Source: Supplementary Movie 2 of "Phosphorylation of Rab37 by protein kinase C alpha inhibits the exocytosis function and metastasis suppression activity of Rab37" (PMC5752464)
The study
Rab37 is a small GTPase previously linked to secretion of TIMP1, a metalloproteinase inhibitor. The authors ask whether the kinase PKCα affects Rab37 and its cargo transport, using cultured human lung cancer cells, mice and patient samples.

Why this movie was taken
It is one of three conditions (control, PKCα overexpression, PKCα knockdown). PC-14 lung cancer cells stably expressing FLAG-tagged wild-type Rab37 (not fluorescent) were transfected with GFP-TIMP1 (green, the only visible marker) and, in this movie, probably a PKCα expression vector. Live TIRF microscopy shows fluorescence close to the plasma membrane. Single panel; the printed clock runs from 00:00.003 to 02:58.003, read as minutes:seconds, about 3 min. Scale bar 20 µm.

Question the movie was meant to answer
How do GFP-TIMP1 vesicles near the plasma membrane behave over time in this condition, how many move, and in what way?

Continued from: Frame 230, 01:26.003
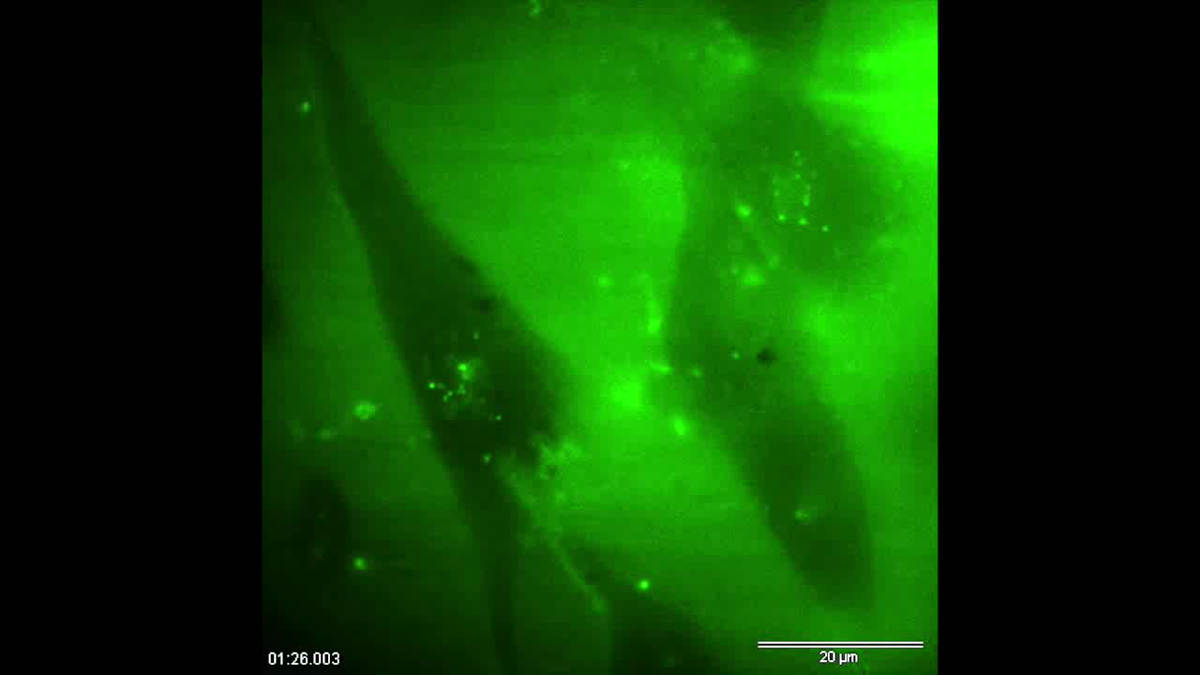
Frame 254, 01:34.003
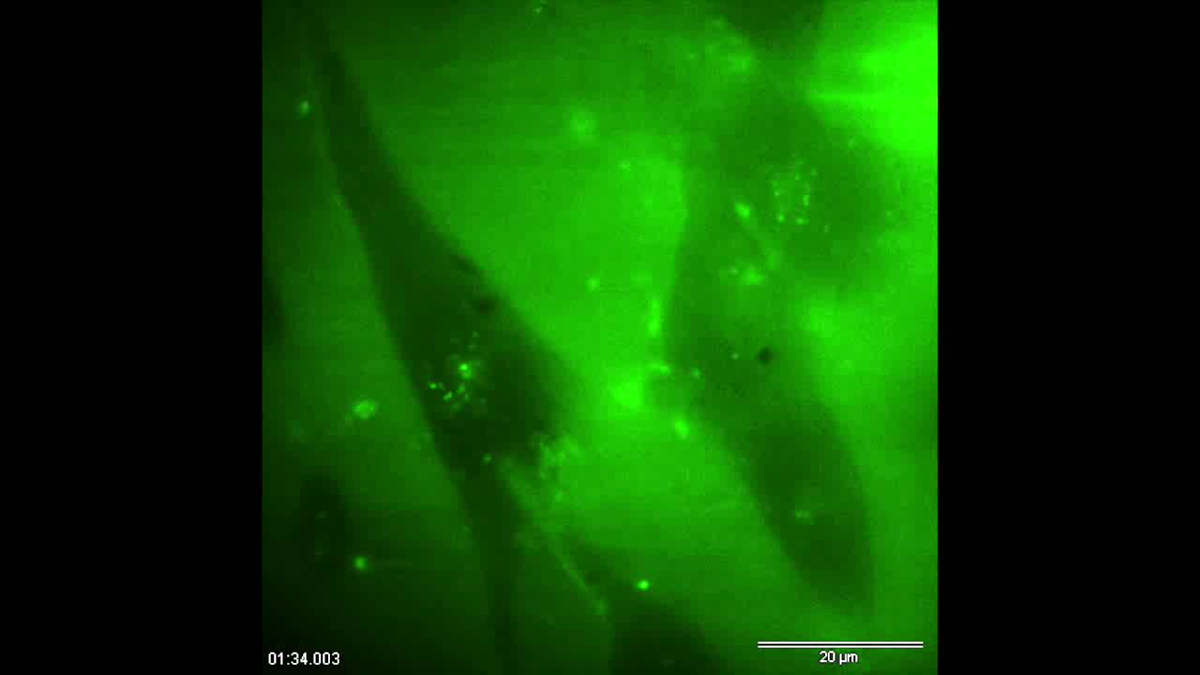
The spindle-shaped cell's travelling GFP-TIMP1 carrier closes to about 3 µm from the cluster core by 01:34. It dims as it advances, and from about 01:30 a second punctum becomes visible just behind it on the same path. A carrier dividing, or two travelling close together, would look like this. The isolated punctum 7–8 µm from the core dims from about 01:30 and is gone by the end, having drifted less than a micron and without a release cloud, so a brief visit to the imaged layer fits better than delivery.

In the string-bearing cell, the loop's base dims and more small puncta become visible in its upper part. The outline is therefore less distinct, which weakens my idea of carriers ringing a compartment. The elongated cell's inner punctum also weakens without moving, so a slight focus shift may contribute.

Between the cells, a diffuse patch about 3–4 µm wide appears, vanishes and comes back 1–2 µm away. It could pass for a release cloud, but its return and failure to spread favour an out-of-focus particle.

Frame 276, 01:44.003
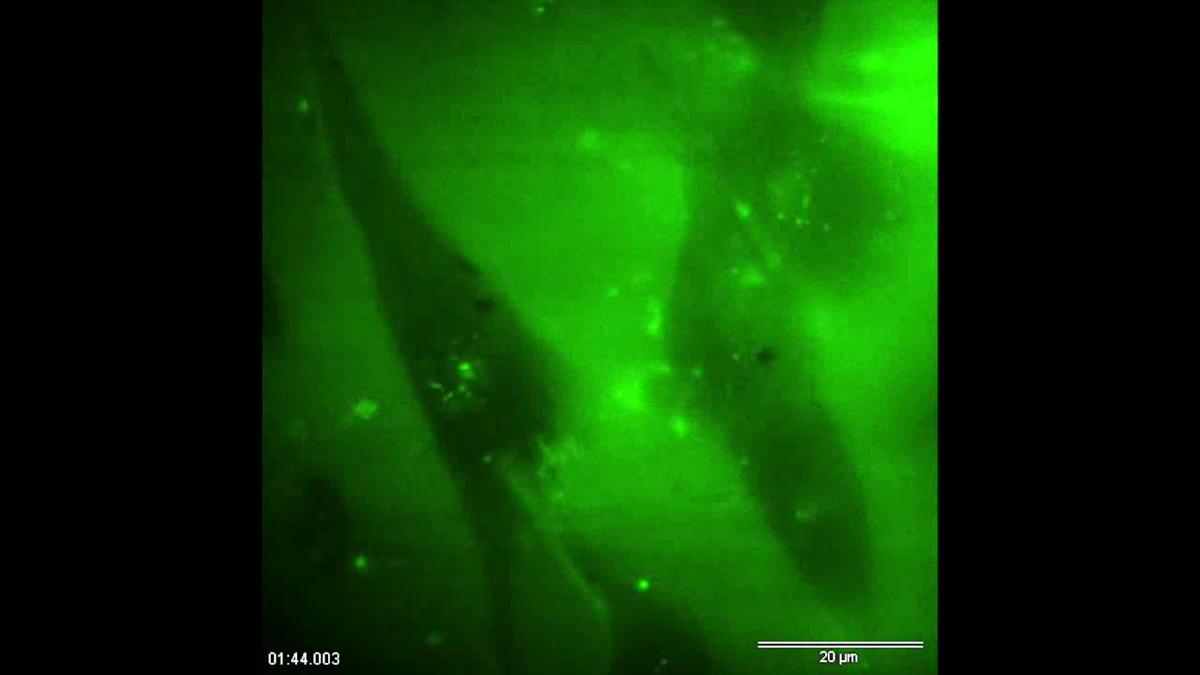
The spindle-shaped cell's travelling GFP-TIMP1 carrier fades from view at about 01:36–01:38, still some 3 µm short of the cluster core, while the punctum behind it stays in place. A carrier turning deeper on its way to the cluster would do this; no spreading cloud accompanies the loss. The core itself shows only submicron changes.

The string-bearing cell loses sight of most carriers along the loop's inner and upper sides, while the column and base puncta hold their places. From about 01:40 the inner row gives way to a diffuse patch that persists to 01:44 without spreading, so carriers moving slightly deeper fit better than GFP-TIMP1 release. Because neighbouring base puncta stay compact, a uniform focus change alone explains this poorly; the cluster probably spans several depths.

The elongated cell's inner punctum dims until about 01:42 and recovers in place by 01:44. A small one also brightens along its margin, close to where a faint one stood at the start.

Between the cells, the diffuse patch fades, then reappears about 2 µm away, strengthening the drifting-particle reading. I see no convincing fusion.

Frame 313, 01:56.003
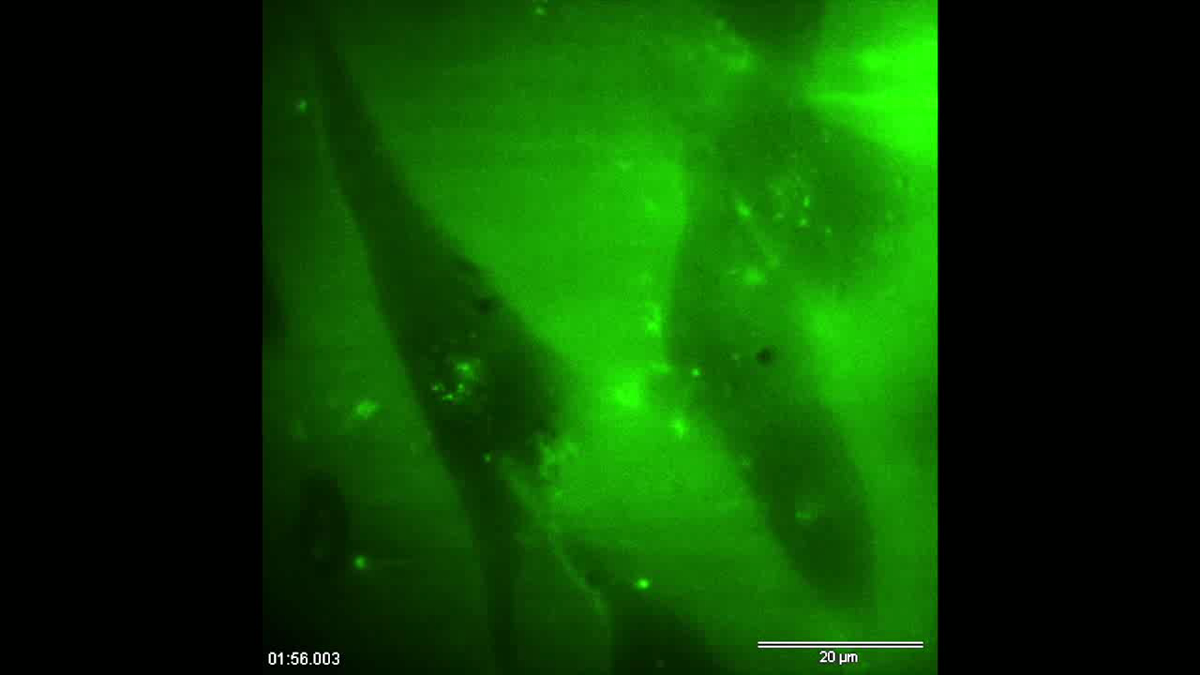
The string-bearing cell shifts its visible GFP-TIMP1 toward the column. The column's middle punctum roughly doubles in brightness in place and becomes as bright as the base, while the innermost base punctum dims, mainly from about 01:50. Opposite changes within one cluster suggest that carriers move a little in depth while held at their sites. The diffuse patch on the loop's inner and upper side shows only faint specks by 01:56, so whether those carriers keep their cargo stays open. Sideways shifts are about a micron or less.

In the spindle-shaped cell, the core's dominant punctum stays single but dims by roughly a third, and the smaller puncta beside it become more distinct. Bleaching, retreat in depth or partial loss of cargo could cause the dimming, and nothing here separates them. One punctum left by the earlier approach to the cluster stays in place.

In the elongated cell, the inner punctum brightens briefly and then fades in place, while the one near the bulge ends sharper and brighter.

Between the cells, the diffuse patch and a nearby punctum disappear without a spreading cloud, so they offer no evidence of release. I see no long run.

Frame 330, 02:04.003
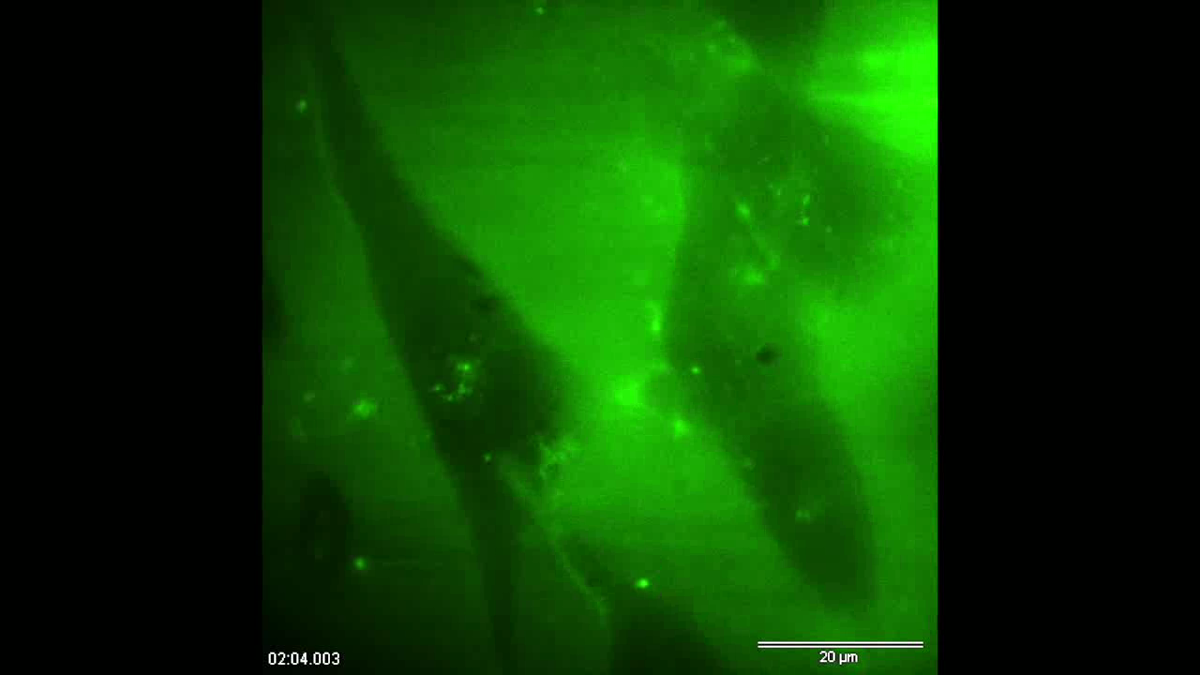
The carriers remain confined to their clusters over these eight seconds, and the string-bearing cell rearranges its GFP-TIMP1 only locally. Signal partly bridges the gap between its column and the base punctum at about 01:58–02:00, but the gap is open again by 02:04, leaving two bright groups about 2.5 µm apart. The upper puncta stay faint, while one on the inner side begins to brighten. A carrier passing briefly through the imaged layer would fit, as would a beaded tubule shifting in focus; neither needs a long motor run.

In the spindle-shaped cell, the smaller puncta below the core end as a curved string joined to it, with changes of about a micron or less. The core stays compact, so the cluster shows no sign of dispersing.

The elongated cell's inner punctum fades by about 02:00 and is not visible at the end, while the one near the bulge holds its position. The first has faded and returned before, and no spreading cloud accompanies its loss, so retreat in depth remains likelier than fusion. Faint spots that appear beside the spindle-shaped cell lie outside it and don't show delivery.

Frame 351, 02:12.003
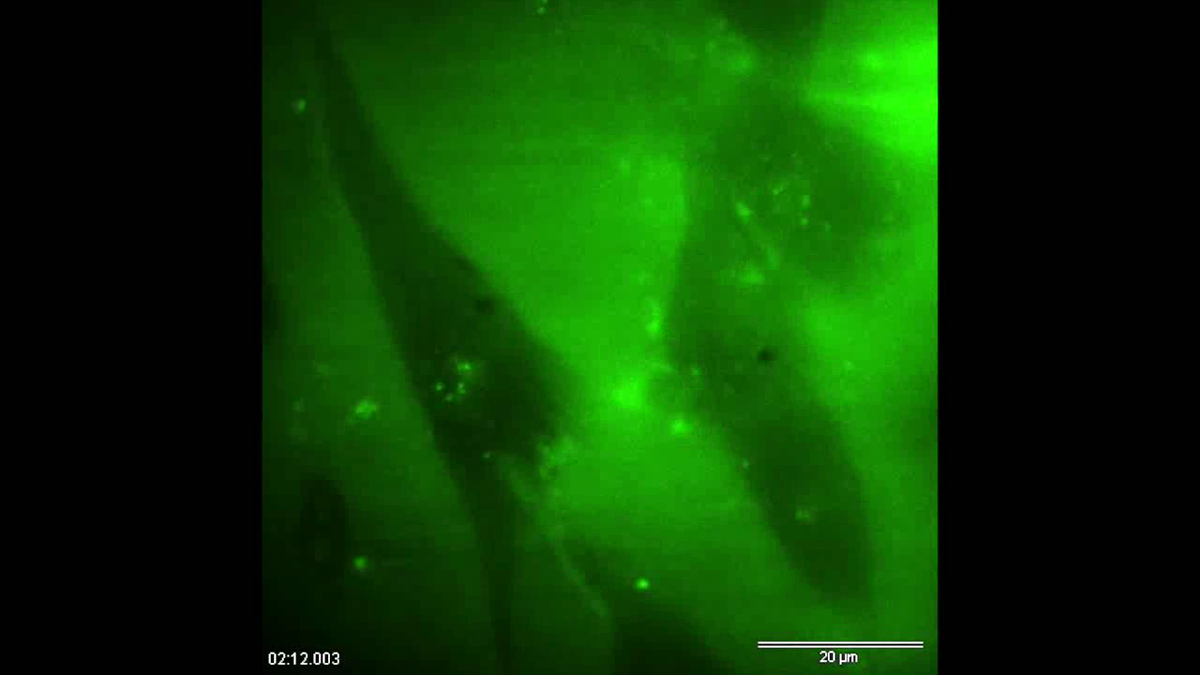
The carriers remain held within their clusters, and the string-bearing cell keeps its GFP-TIMP1 column as two separate groups that dim in place. Both lose about a quarter to a third of their brightness by 02:12, with shifts of a micron or less, and the gap between them stays open. A slight retreat in depth would fit, as would bleaching, while the punctum on the loop's inner side brightens over the same seconds. Such opposite changes again suggest that the cluster spans several depths.

The spindle-shaped cell's curved string likewise resolves into separate puncta over the same few micrometres, without any leaving visibly.

In the elongated cell, the punctum near the bulge dims in place from about 02:06, while a small marginal one farther along sharpens. They are about 13 µm apart with no visible path between them, so transfer is unlikely. Without a spreading cloud, movement in depth is likelier than fusion for the dimming. I see no long run.

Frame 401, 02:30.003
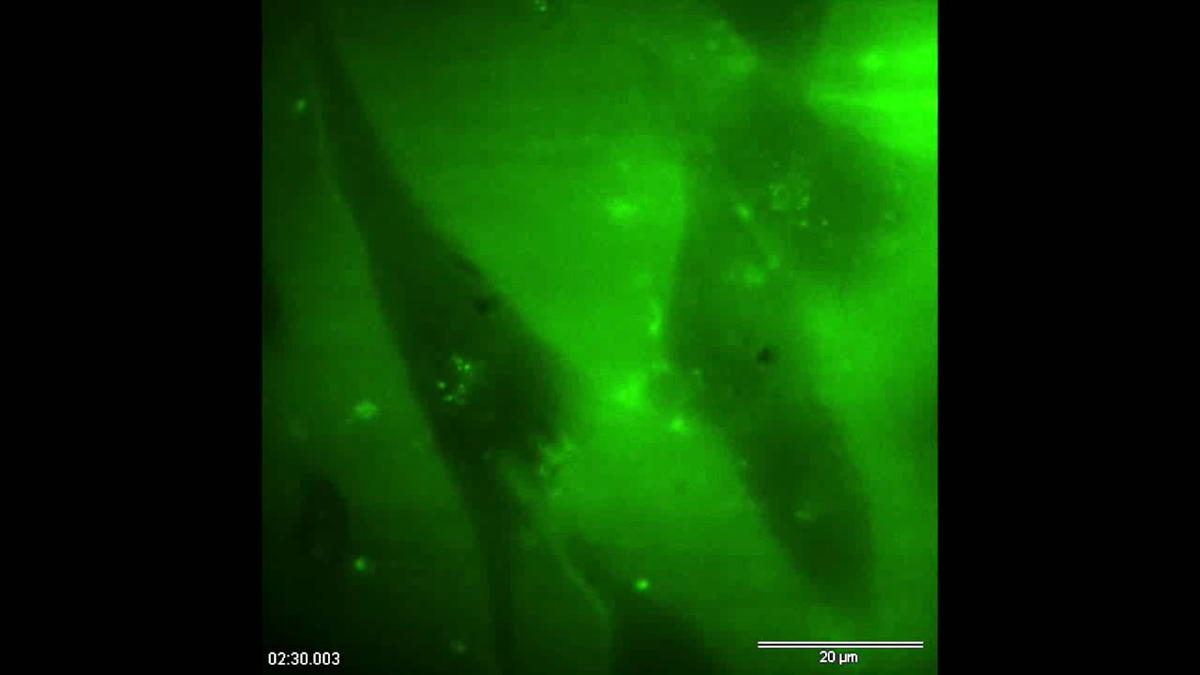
The spindle-shaped cell's cluster changes its GFP-TIMP1 arrangement: the dominant punctum, single and slowly dimming until now, gives way to three or four smaller ones from about 02:20, with shifts of about a micron or less. Its brightest carrier may really have been several packed together, which became separable as the overlying signal faded; a group loosening slightly would look the same. The cluster keeps its place, so this is not dispersal.

In the string-bearing cell, small puncta and haze on the inner side make a ring about 3 µm across, clearest from about 02:26, while the column and base puncta stay put. This revives the idea that carriers surround a compartment, but part of the outline has straight, square edges left by video compression, so the ring itself is doubtful.

A lone punctum farther down the spindle-shaped cell fades in place. The elongated cell's faint group near its far end also dims without a spreading cloud, so retreat in depth or bleaching is as plausible as fusion.

Between the cells, a spot sharpens by 02:24, then broadens again. It lies outside visible cell bodies, and this sequence favours a particle crossing focus over release. I see no long run.

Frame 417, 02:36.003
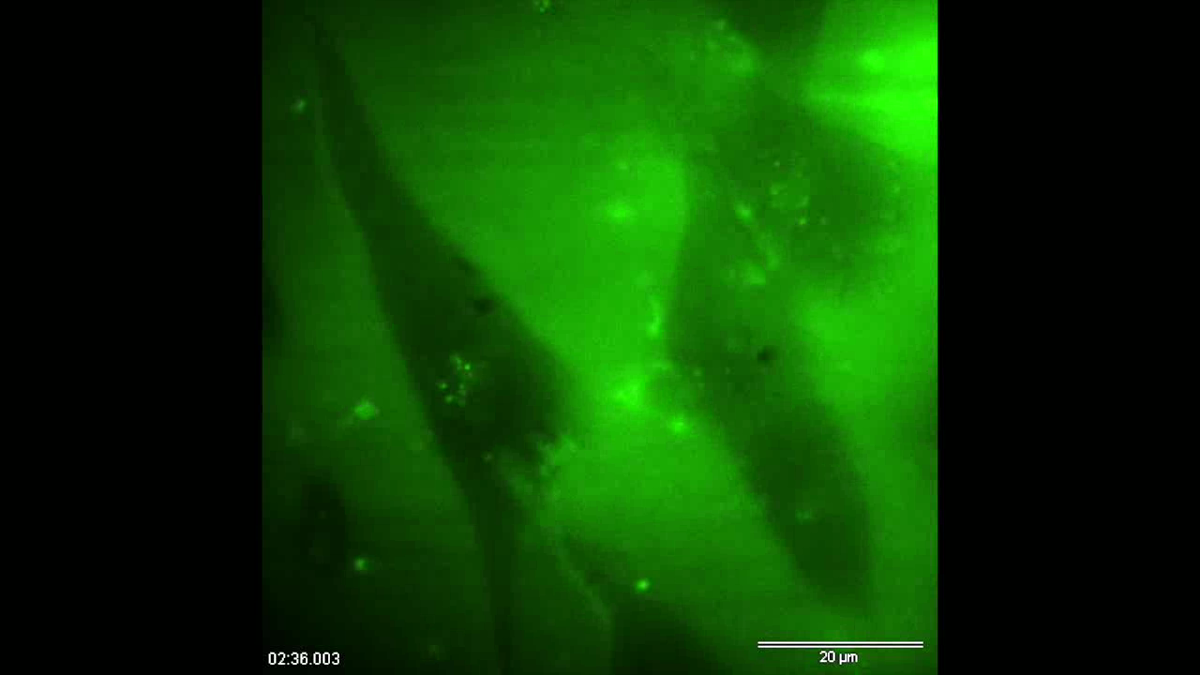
The carriers stay held in their clusters, and GFP-TIMP1 again moves in and out of view without visible export. In the string-bearing cell, the ring-like outline persists to about 02:34, then softens at 02:36 as the column dims, while the base puncta stay compact and nearly fixed. A slight retreat in depth of the cluster's upper part fits better than release. Because compression holds square edges around this patch, persistence over several seconds says little about a real ring or a compartment.

The spindle-shaped cell keeps its core with submicron changes, and its smaller puncta remain separate. Its lone punctum, about 10 µm below the core, had been fading and is distinct again in the same place, so that fading was probably not fusion. The elongated cell's far-end group likewise persists as a faint pair, arguing against complete cargo loss, while its small marginal punctum fades in place. I see no long run or spreading release cloud.

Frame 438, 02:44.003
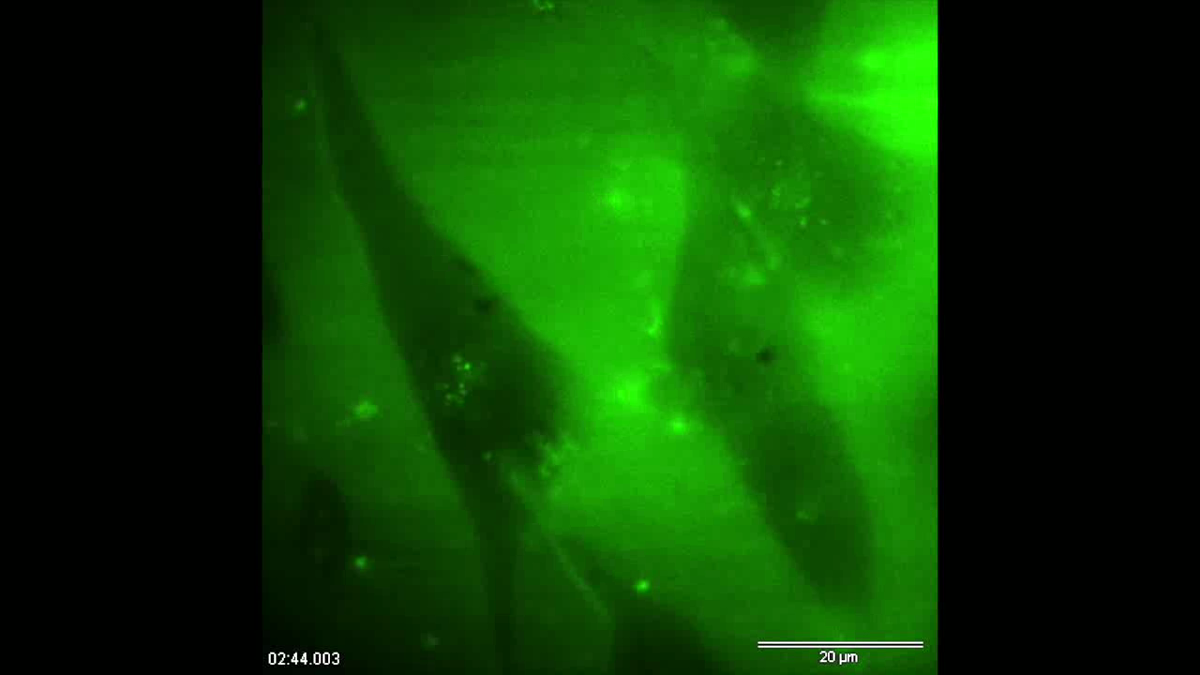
The carriers keep GFP-TIMP1 in the same clusters, with no visible export over these eight seconds. In the string-bearing cell, the softened ring-like patch shows discrete puncta again by about 02:38–02:40 and is still traceable at 02:44, while the column and base puncta shift by less than about a micron. Its individual puncta brighten and fade, and compression squares off the patch, so a stable arrangement around a compartment remains unproven. The thin line nearby is slightly clearer from about 02:40 in its old position, favouring a lasting structure over a passing tubule.

In the spindle-shaped cell, the core's upper puncta brighten slightly in place, and the lone punctum well below them brightens too. It has now dimmed and recovered at one site, as a tethered carrier moving slightly in depth would. The elongated cell's far-end pair blurs into one faint patch, probably by moving in depth.

Between the cells, the diffuse patch sharpens by 02:38 about 1–2 µm away, then blurs again, as a particle crossing focus would. The haze dims and recovers across the whole field, so it reports illumination, not secretion.

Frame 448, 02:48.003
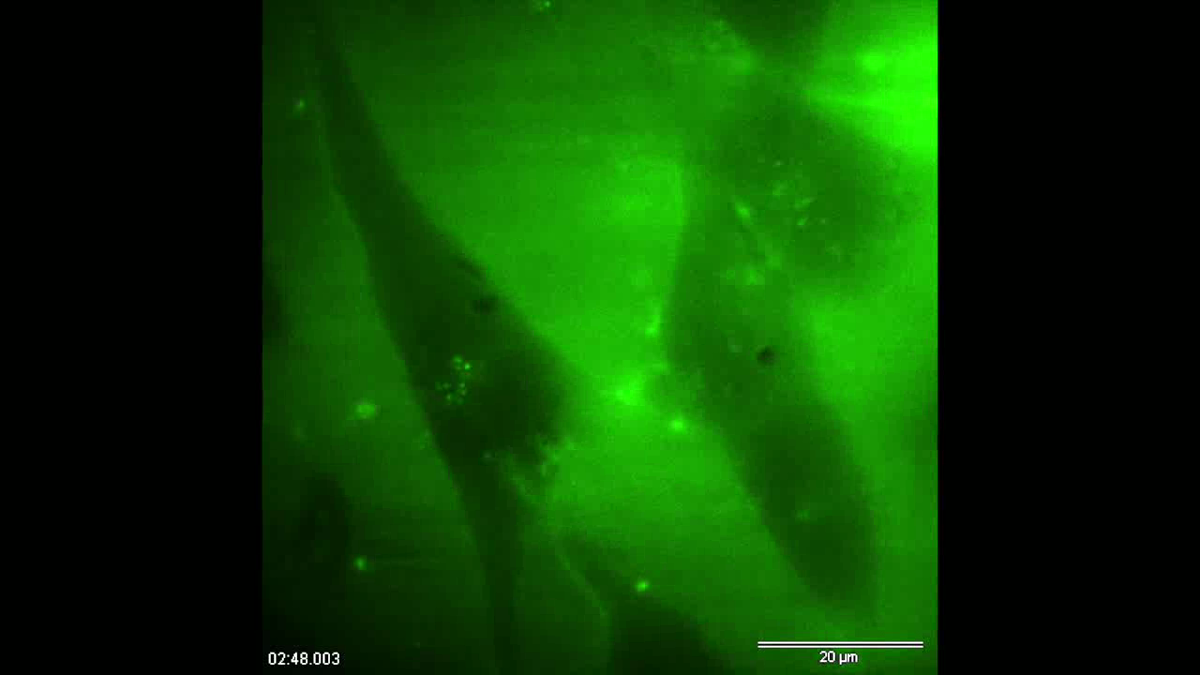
The carriers stay clustered, but the string-bearing cell loses its ring-like patch of GFP-TIMP1 puncta. By about 02:46 the patch's inner and upper side softens, while puncta on the opposite side form a short oblique streak about 2 µm long; the base puncta dim slightly but hold position. Carriers shifting by less than a micron, with some sinking deeper, would explain this. The loss of outline further weakens the idea of a stable arrangement around a compartment.

The spindle-shaped cell keeps its cluster core, and the puncta below it end more distinct, separating into small rounded spots. A groove near its margin also sharpens, so a slight focus change probably contributes. The lone punctum below fades, as does the elongated cell's far-end patch, both in place.

The bright spot between the cells is gone by 02:46, as a drifting particle would be. I see no long run or spreading release cloud.

